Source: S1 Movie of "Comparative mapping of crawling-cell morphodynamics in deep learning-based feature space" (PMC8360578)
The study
The authors film fast crawling cells of several kinds, turn the images into outline masks, train a neural network to sort the masks by cell type, and compare the shapes with those from a computer model of cell movement.

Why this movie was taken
It shows examples of the recordings used to train the network. Three panels, labelled left to right: Dictyostelium (agg), aggregation-stage AX4 cells starved for 3.5 h on uncoated glass; HL-60, neutrophil-like cells differentiated with DMSO for 3 days, on fibronectin-coated glass with 1 nM fMLP; and keratocyte, cells cultured from scales of a cichlid fish. The first two are fluorescence images (grey on black) of Lifeact, which marks F-actin, fused to mNeonGreen (Dictyostelium) or mTurquoise2 (HL-60). The keratocyte panel is DIC, without a fluorescent marker. Images were recorded every 5 s (Dictyostelium, HL-60) or 2 s (keratocyte); no clock is printed, and playback timing per panel is not stated. Each panel has its own 10 µm scale bar, drawn at different lengths.

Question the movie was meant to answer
What shape does each kind of cell take as it crawls, and how does that shape change over time?

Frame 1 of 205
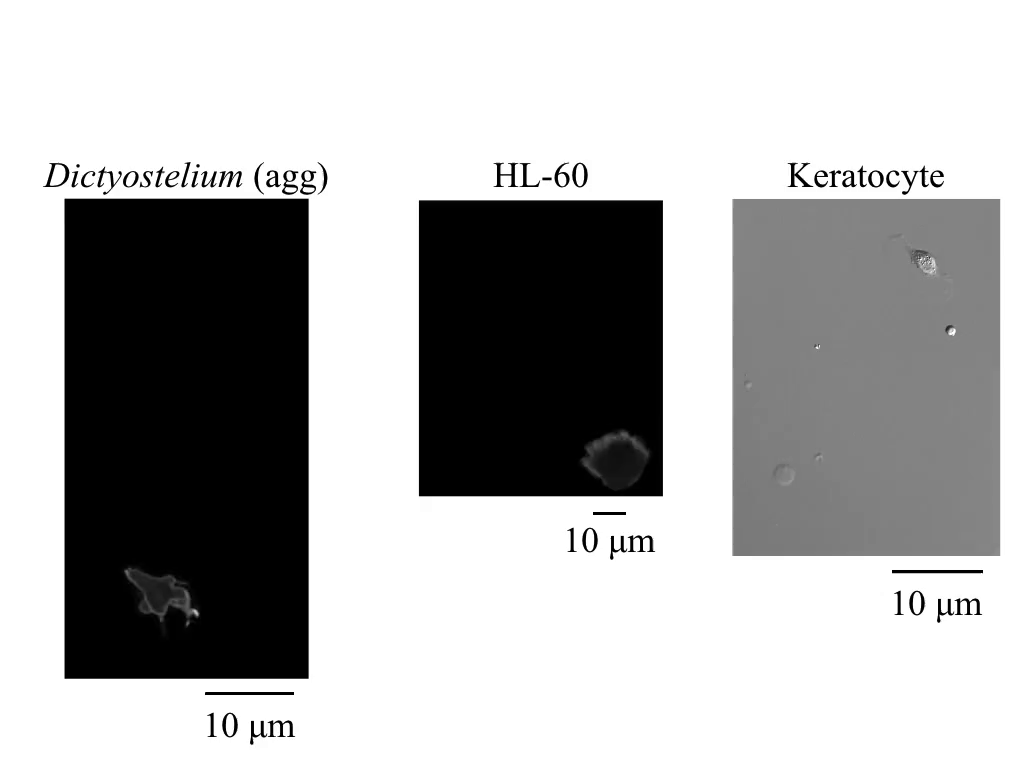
Three kinds of crawling cell use the same machinery to reach different shapes. In each, actin polymerising against the membrane pushes the edge outward, adhesion gives it grip, and, as known from other work, myosin II contraction pulls in the sides and rear. Shape depends on how many fronts form, how wide they are and how long they last, and the movie will follow that balance over time.

The aggregation-stage Dictyostelium cell is irregular, with several projections competing at once. Lifeact outlines its thin cortex and is brightest at the tip of a curved projection at one end, probably a recently assembled pseudopod or a folded edge. The opposite end tapers, but one frame cannot say which end leads.

The HL-60 cell, about 20 µm across, is already asymmetric: a broad, ragged, F-actin-rich margin covers one side, while the opposite margin is smoother and dimmer. This suggests a ruffling lamellipodium with a rounded rear. The fMLP in its medium is a neutrophil attractant that promotes such polarity.

The keratocyte has a thick, granular, spindle-shaped body with very thin lamella extending faintly from both ends. Keratocytes typically glide at right angles to their long axis, but its direction is not yet shown. DIC reports thickness gradients here, so its actin is inferred.

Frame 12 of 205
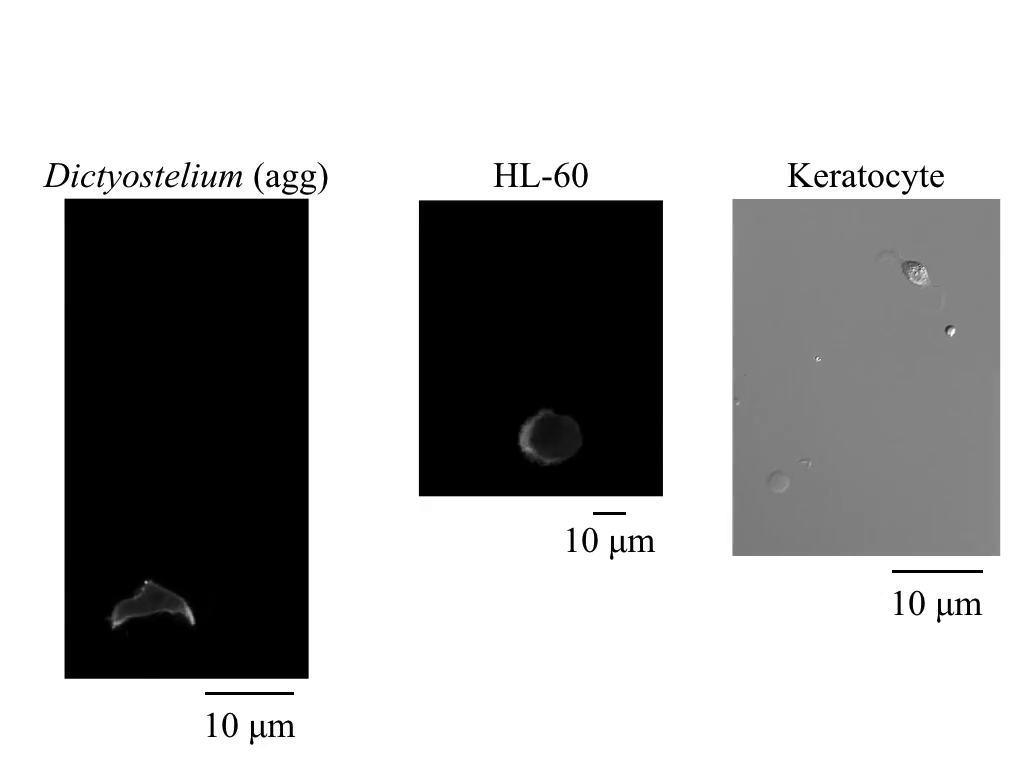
The HL-60 cell now shows stable polarity in use: its ragged, F-actin-rich margin leads, and the cell travels about one diameter (roughly 20 µm), confirming that this side is the lamellipodium. The front reshapes continually and swings around the cell as the path turns, while the dim rear stays smooth and rounded. Probably one broad zone of actin assembly keeps renewing itself and outcompetes rivals.

The Dictyostelium cell remodels heavily but goes almost nowhere. Projections appear and withdraw at both ends, leaving an arched cell with two F-actin-bright tips and a concave margin between. The tips could be competing pseudopods or attached corners under tension, so the bright projection noted earlier need not be a front.

The keratocyte glides slowly at right angles to its long axis, as predicted, covering less than a body length. Its body and two lamellar lobes advance together with little shape change, suggesting that protrusion and rear retraction are balanced.

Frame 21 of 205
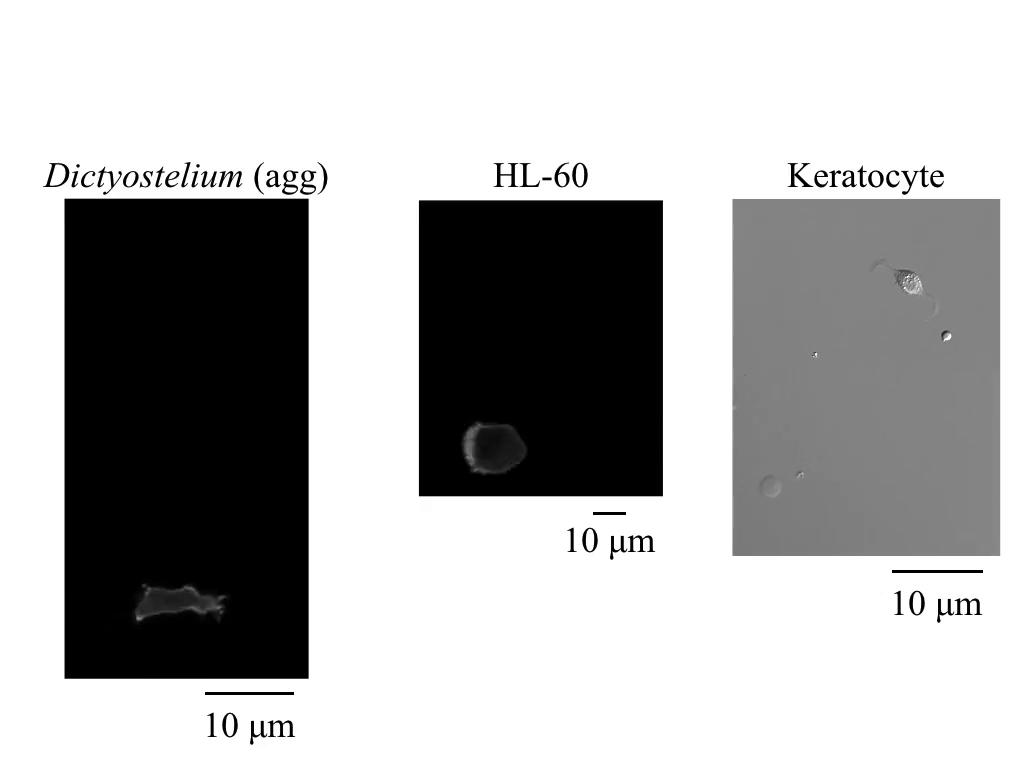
The Dictyostelium cell is breaking its stalemate: one of the two F-actin-bright ends gains the upper hand and the cell begins to travel. That end broadens, sends out faint, short-lived projections and finishes ragged and finely branched, while the opposite end follows and the concave arch straightens. Both ends shift by roughly 3–4 µm in the same direction, so protrusion is now coupled to release of the trailing end. The bright corners left there are probably lingering attachments rather than a rival front.

The HL-60 cell keeps its polarity and advances nearly another diameter. Its front briefly splits into lobes with a notch between them, then merges into one broad rim, as if local bursts of actin assembly compete within a single front. The rear alternately narrows and rounds, consistent with contraction pulling it forward.

The keratocyte holds its body and two lobes with little change. Nearby debris shifts too, so part of the glide noted earlier may be field drift.

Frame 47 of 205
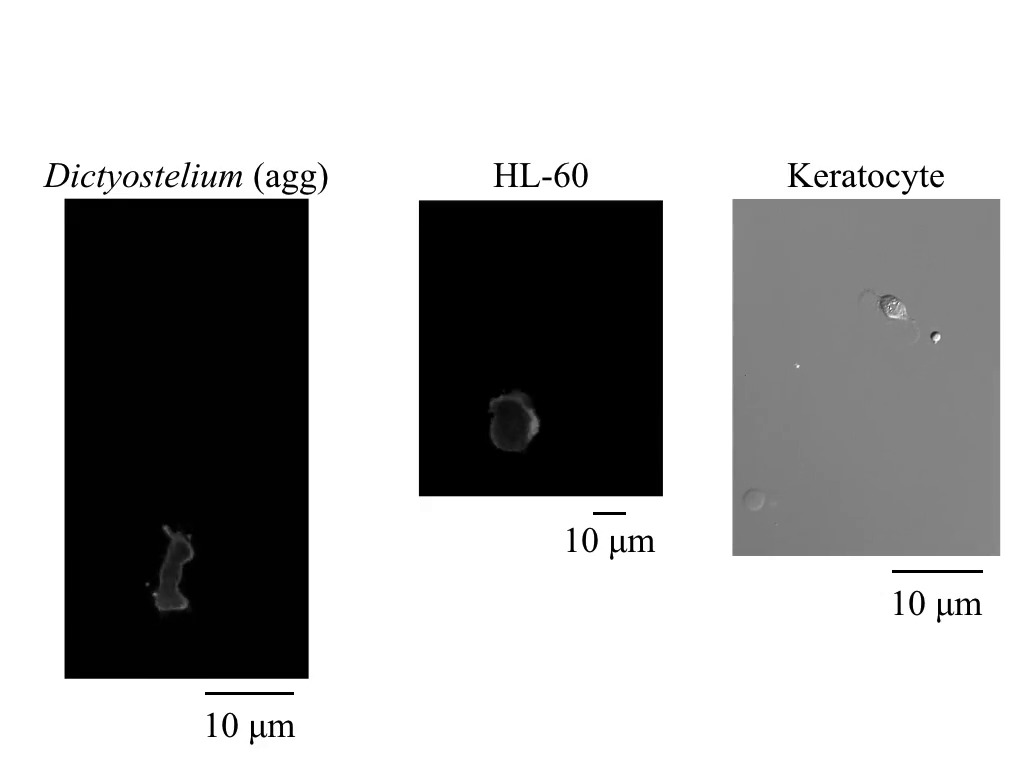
The HL-60 cell loses its polarity and rebuilds it on the other side, so the "stable polarity" noted earlier was only temporary. Its rear first draws out into a narrow tail behind the bright front. That front then weakens, and F-actin-rich lobes push out around much of the margin. Lobes on the former rear side take over and merge into one ragged rim, with a smooth margin opposite. Probably the dominant front lost its inhibition of rivals; the weak, apparently uniform fMLP would offer little directional guidance.

The Dictyostelium cell also overturns its earlier winner. A side projection bends it back into an arch with two bright tips, then a third front grows from the convex side. The old arms shorten into a broad base as the cell elongates along the new axis, a turn of about 90°, consistent with their material feeding the new front.

The keratocyte keeps its two-lobed shape and moves farther than most nearby debris, supporting genuine gliding on top of drift.

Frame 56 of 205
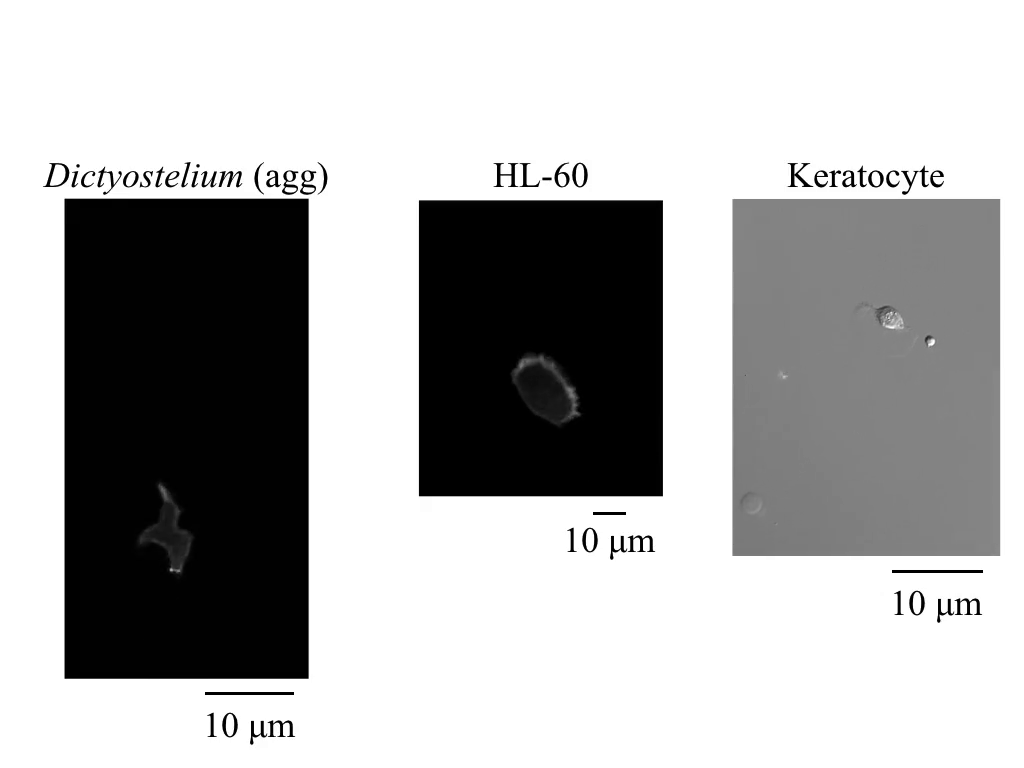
The HL-60 cell turns its rebuilt front into a wide, productive lamellipodium and moves about 14 µm. The F-actin-rich rim is notched at first, with a lobe jutting from one end. It then spreads along one whole flank, and the cell stretches sideways into an oval that travels roughly perpendicular to its long axis, much like the keratocyte. Probably actin assembly spread laterally along the edge while contraction kept the smooth, dim rear short.

The Dictyostelium cell keeps its new axis but splits its front. Two arms diverge into a T while the old base narrows and retracts, and then a slender, F-actin-bright pseudopod emerges between them. One arm shrinks back into the body; the other persists as a side branch. Front and rear both advance about 4–5 µm, so repeated splitting still yields net travel. Two bright points at the rear may be retraction or adhesion sites.

The keratocyte glides roughly an eighth of its width, partly shared with debris drift, its two-lobed shape nearly unchanged. That is about 5 µm if the cell is some 40 µm wide, as the scale of a companion movie, apparently of the same cell, indicates; the bar printed here would make it an implausibly small 9 µm.

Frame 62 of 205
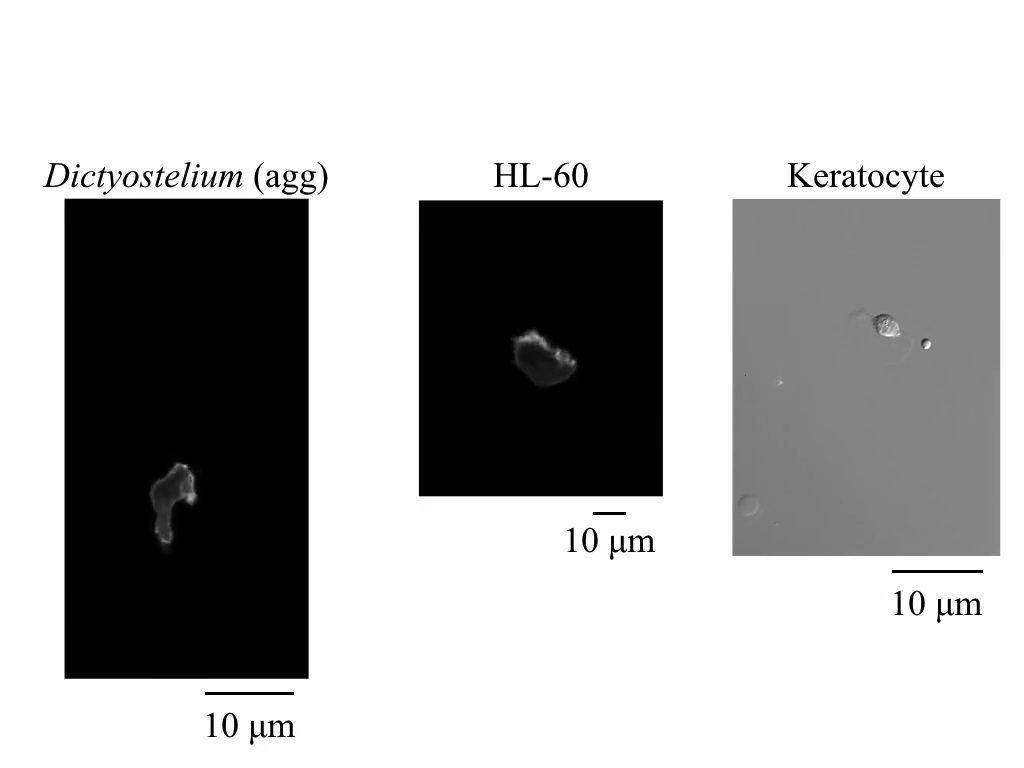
The Dictyostelium cell settles its three-way contest, then turns the winning front sideways. The slender pseudopod thickens as the side branch is absorbed, leaving a straight column with a blunt end. Lifeact then brightens at one corner of that end, which sends out thin, filopodium-like spikes and swells into a hooked, F-actin-rich lobe. Actin assembly has probably shifted to that corner, so the cell steers by biasing its existing front. The rear narrows and advances about 3 µm, so retraction keeps pace.

The HL-60 cell travels another 10 µm or so, but its wide front does not stay even. The rear moves up slightly more than the front, making the cell shorter. Its F-actin-rich rim then caves in between two bright lobes, suggesting that protrusion stalled at the middle while the flanks continued, or that the edge folded back as a ruffle.

The keratocyte keeps its shape and moves about 4 µm by the companion movie's scale, roughly half of it shared with the debris.

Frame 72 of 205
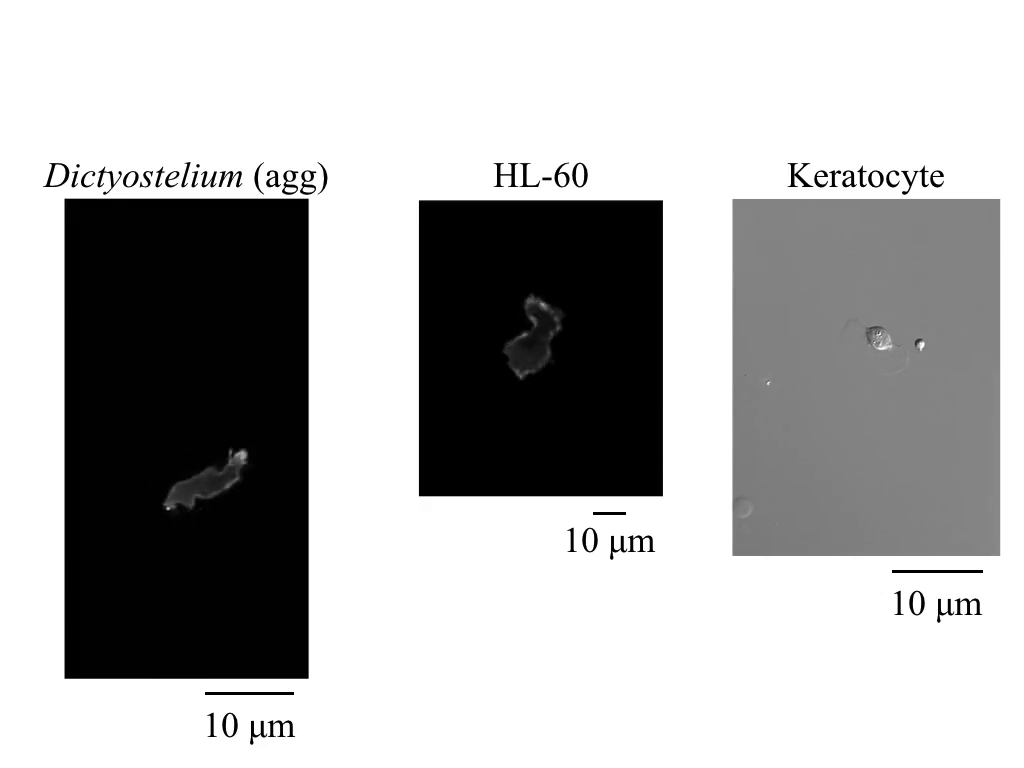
The Dictyostelium cell abandons the turn it had begun and reorients by making a new front. The hooked lobe lengthens into an F-actin-bright arm, but then a fresh pseudopod grows sideways near the bend. That pseudopod thickens while the arm tapers and withdraws into the body, leaving an elongated cell with a ragged, F-actin-rich head. So the corner steering I described earlier was only temporary. Membrane tension or shared actin regulators probably let one protrusion suppress the other. The rear follows by about 4 µm, with bright points that may mark attachments.

The HL-60 cell breaks its broad lamellipodium into competing lobes. One flank withdraws, and the surviving lobe stretches about 10 µm into a hooked extension joined to the body by a neck. The body lags, and its margin grows more ragged and outlined by Lifeact, suggesting that protrusion has outrun rear retraction and polarity is weakening.

The keratocyte keeps its two lobes and moves roughly 6 µm relative to the drifting debris, obliquely to its long axis.

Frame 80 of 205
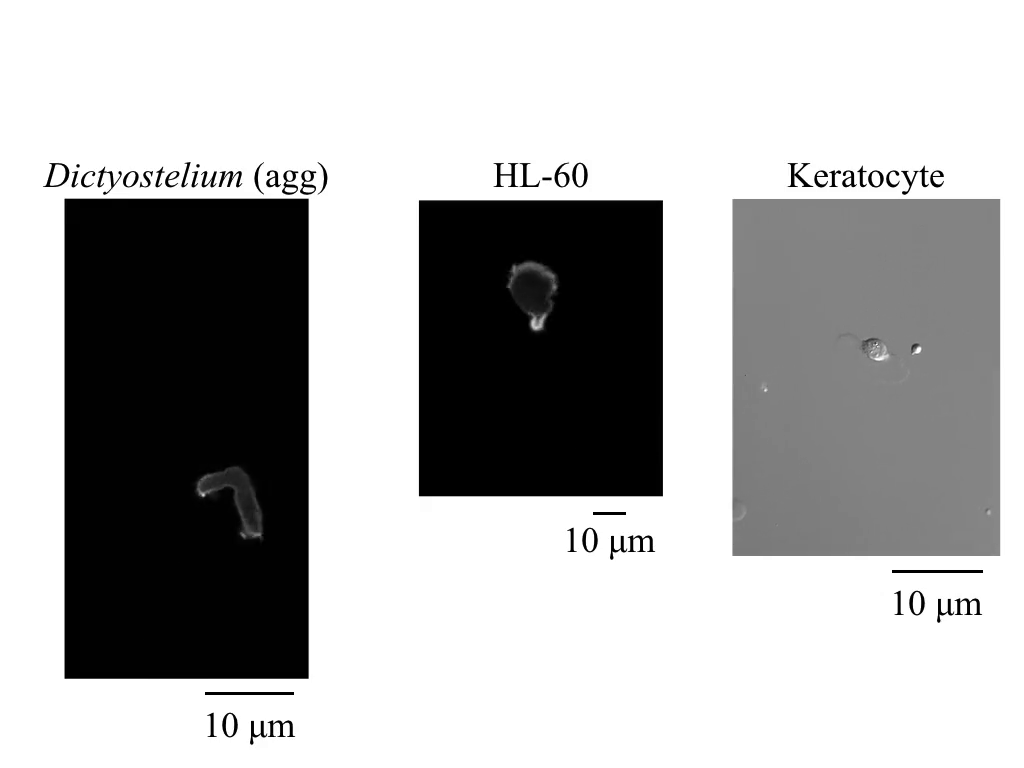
The HL-60 cell resolves its lag by pouring its body into the leading lobe. The hooked extension fills out, the neck disappears, and a broad F-actin-rich rim caps the front. The front gains about 10 µm while the rear travels about 15 µm, collapsing into a short tail where Lifeact becomes brightest. So the polarity I thought was weakening was about to consolidate. The tail resembles a neutrophil uropod, probably compacted by myosin contraction; folded membrane and cortex could add to its brightness.

The Dictyostelium cell makes another sharp turn, again with a new side pseudopod. Its ragged head broadens and stalls, then an F-actin-bright projection emerges from one flank and quickly lengthens to about 7 µm. Lifeact fades along it as it thickens, suggesting that cytoplasm fills it while assembly persists near the tip. The old head becomes the elbow of an L, and the rear follows by about 4 µm.

The keratocyte keeps its shape, moving about 4 µm relative to the debris.

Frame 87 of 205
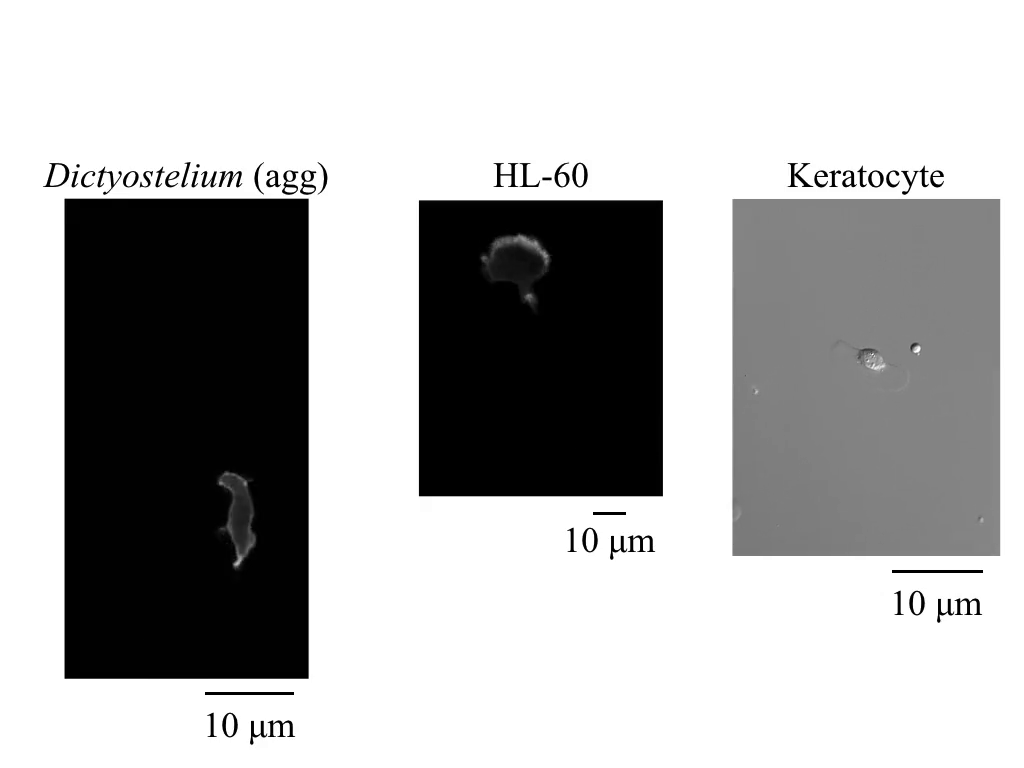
The Dictyostelium cell carries its turn through, so the new side pseudopod becomes the lasting front. A ragged, F-actin-bright spike first juts sideways from near the pseudopod's tip and is largely absorbed. The tip then narrows and pushes on with faint spikes, reaching about 3 µm beyond its old position. Meanwhile the hooked rear, the other limb of the L, withdraws by a similar distance, and the cell straightens along the pseudopod's axis. Front and rear therefore keep their identities through the turn, probably because actin assembly stays near the leading tip while contraction draws in the rear. A small flank projection by the end shows that rival sites still fire.

The HL-60 cell widens its front as its tail thins. The F-actin-rich rim advances steadily by about 8 µm and spreads from roughly 16 to 21 µm across. The tail initially stays put, stretching into a stalk, then follows by about 7 µm, probably as adhesions release. Its Lifeact fades after an early peak, consistent with disassembly or unfolding of the compacted cortex.

The keratocyte keeps its two lobes and glides about 4–5 µm, partly with the drifting debris.

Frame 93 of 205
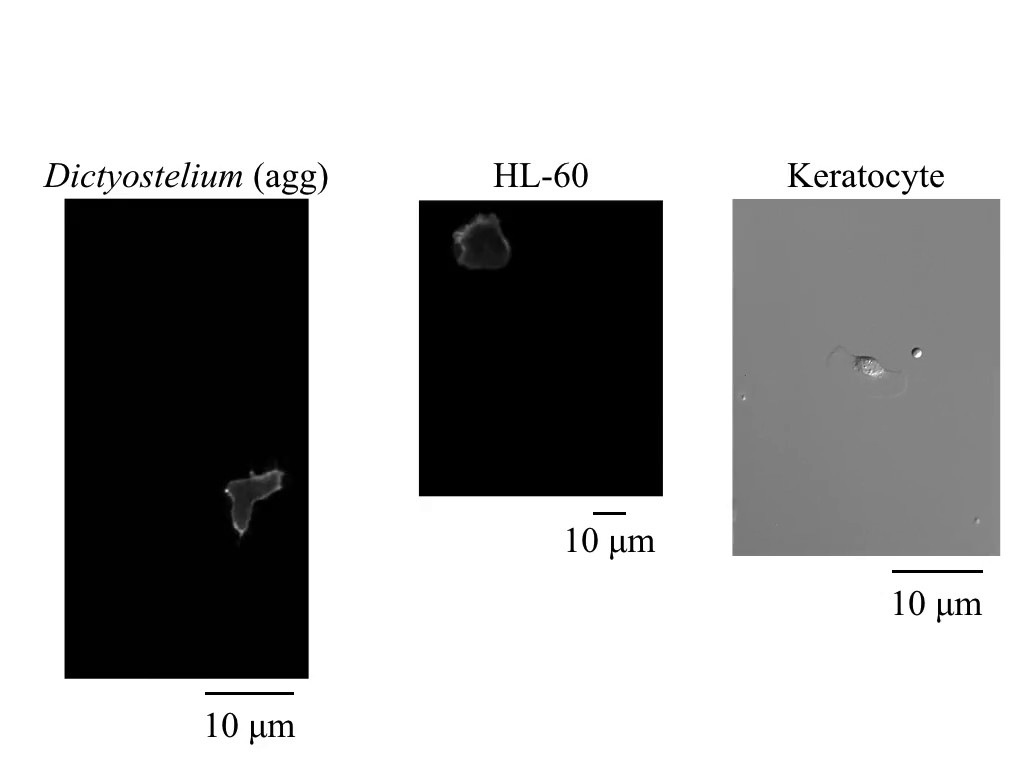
The Dictyostelium cell reverses: it builds a new front at its trailing end and then withdraws the one it had been extending. The hooked rear first broadens into a T, then the corner opposite the hook sends out an F-actin-bright, spiky arm. The arm extends by about 3–4 µm and thickens, while the tapered old front retracts by a similar distance, mostly after the arm is established. Rear identity is therefore not fixed; fading inhibition from the old front probably let actin assemble there, and cytoplasm is probably being transferred into the new arm. The hook's bright corner persists, perhaps as an attachment or retracting edge, and the small side projection is absorbed.

The HL-60 cell loses its tail abruptly. The tail trails until frame 90, then is gone by the next, leaving a smooth rear and no visible fragment, which favours sudden adhesion release and recoil over slow disassembly. The front brightens briefly, then dims and becomes lobed, with ragged protrusion shifting toward one flank as the cell narrows from about 21 to 18 µm and turns that way.

The keratocyte keeps its two lobes; its shift of about 4 µm is partly drift.

